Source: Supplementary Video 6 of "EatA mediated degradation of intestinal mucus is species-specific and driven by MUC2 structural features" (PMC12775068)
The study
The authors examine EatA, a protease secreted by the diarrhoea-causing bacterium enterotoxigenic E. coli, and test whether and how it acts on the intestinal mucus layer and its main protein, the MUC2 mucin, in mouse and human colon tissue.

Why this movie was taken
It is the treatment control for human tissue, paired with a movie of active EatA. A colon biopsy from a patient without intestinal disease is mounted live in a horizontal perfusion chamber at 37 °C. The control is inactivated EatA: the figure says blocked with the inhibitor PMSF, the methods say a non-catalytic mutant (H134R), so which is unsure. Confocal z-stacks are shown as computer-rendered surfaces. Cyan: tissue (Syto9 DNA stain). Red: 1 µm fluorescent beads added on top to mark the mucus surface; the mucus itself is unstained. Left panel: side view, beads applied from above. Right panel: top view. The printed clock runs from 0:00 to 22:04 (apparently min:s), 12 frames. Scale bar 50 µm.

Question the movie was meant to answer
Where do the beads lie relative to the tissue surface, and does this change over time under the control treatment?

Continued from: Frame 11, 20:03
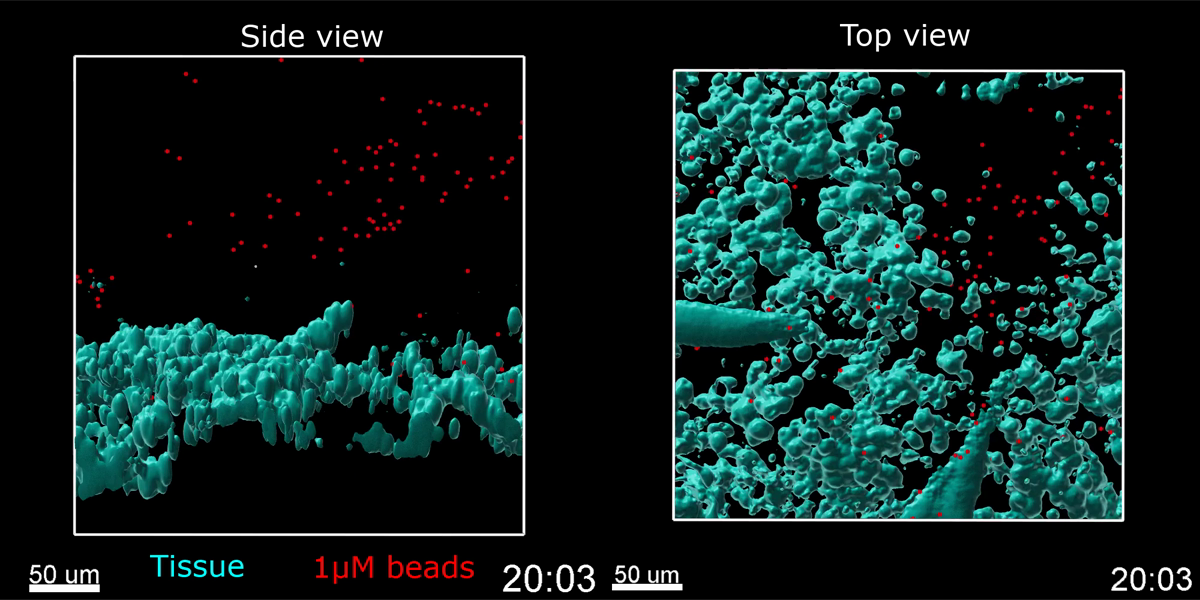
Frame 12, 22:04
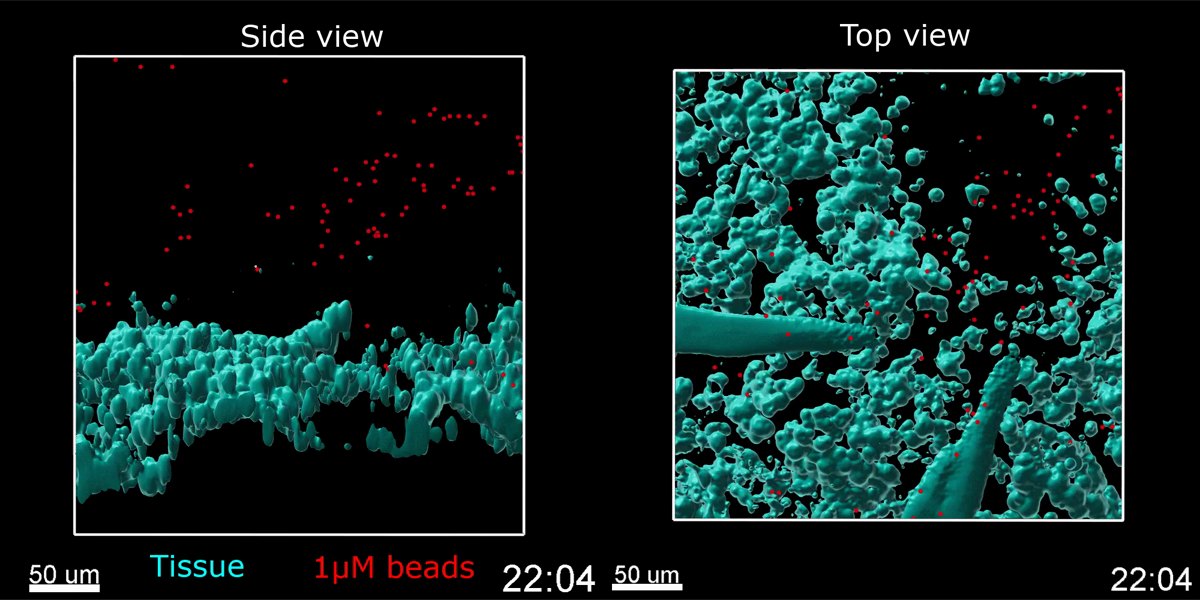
The mucus barrier ends the 22 minutes still keeping most beads off the epithelium, and the shared bead motion slows. From above, the largest set, sixteen beads, shifts by only about 1 µm, while a smaller set of seven slides about 3 µm; nearby tissue moves 1–2 µm. The gel may be coming to rest on the firmer mucus below, although some beads in the slow set may simply be held near the tissue. In the side view, matched beads sink a little further, the main cloud stays about 45 µm above the central tissue and the far-left beads about 15–20 µm. Three deep beads on the right barely move and one persists in the dip. Only one other newly lies just above the dip, so penetration remains sparse with inactivated EatA.

The bead at the central lobe's tip has left it, and a bead now lies about 15–20 µm away, beside and below the tip. It may be the same bead, which weakens my suggestion that it was stuck there.

Both smooth Syto9-positive bodies lengthen by another 30–50 µm without pushing neighbouring cells, favouring dye accumulation or surface rendering over tissue movement.

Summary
In healthy human colon, goblet cells secrete MUC2, which forms a hydrated gel that keeps bacteria-sized particles off the epithelium. Here 1 µm beads mark that unstained barrier. At 0:00 all visible beads lay above the Syto9-stained biopsy, about 30 µm clear of its highest point. The biopsy sank by up to 30 µm by 2:00, and beads then settled toward it, so that by 6:01–8:01 the gap on the left was 10 µm or less, with some beads reaching the tissue tops. By 10:02 well over half the beads had left the imaged volume without piling up on cells, probably carried off in fluid or loose mucus. The biopsy rose by 12:02 and sank by 14:02, so clearance fluctuated. From 16:03 sets of beads slid a few micrometres together, as if held in a soft gel, and this creep slowed toward the end. At 22:04 the main cloud remained about 45 µm above central tissue and the far-left beads 15–20 µm, with only a few deeper beads.

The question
Partly answered. Most beads lie above the tissue throughout, as 0:00, 14:02, 16:03 and 22:04 show best. Their distance changes, narrowing at 6:01–8:01 and widening again by 14:02, but the beads do not progressively collapse onto the epithelium. Beads at tissue height go from none at 0:00 to about 4–13 from 8:01 onward, while total beads fall more than threefold, and projection cannot show whether they touch cells. Tissue movement, bead loss and changing Syto9 surfaces prevent a clean measure of mucus thickness. A barrier therefore seems to persist here, but imperfectly. The paired movie labelled active EatA looks cleaner: its bead layer stays at least about 80 µm above a more continuous tissue surface throughout, with no bead at tissue height. Bead separation in these two movies thus gives no sign of a better barrier in the control. Differences between biopsies, or an exchange of the two labels, could explain this, and the movies cannot decide between them.

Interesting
1. From 16:03 to 22:04, sets of up to about seventeen beads share one shift that differs from nearby tissue, falling from about 5 to 1 µm per two minutes. The outer mucus may creep over the epithelium as a cohesive gel and come to rest. Confidence is moderate, because slow flow could contribute. The bead layer in the paired movie also shares motion that slows with time, so this is probably not specific to treatment. Tracking beads every second, with labelled mucus and flow stopped, would separate gel motion from diffusion.

2. Three beads at tissue height on the right barely move from 16:03 to 22:04. They may be lodged in crypt openings or thin mucus. Confidence is high for persistence, low for location. Optical sections with membrane and MUC2 labels would locate them.

3. Syto9-positive tissue becomes more continuous, and from 18:03 two bodies lengthen by tens of micrometres without displacing neighbours. Dye may be entering deeper or damaged cells, though rendering is at least as likely. Confidence in a biological cause is low. Raw stacks at fixed thresholds plus a membrane-impermeant death dye would test this.

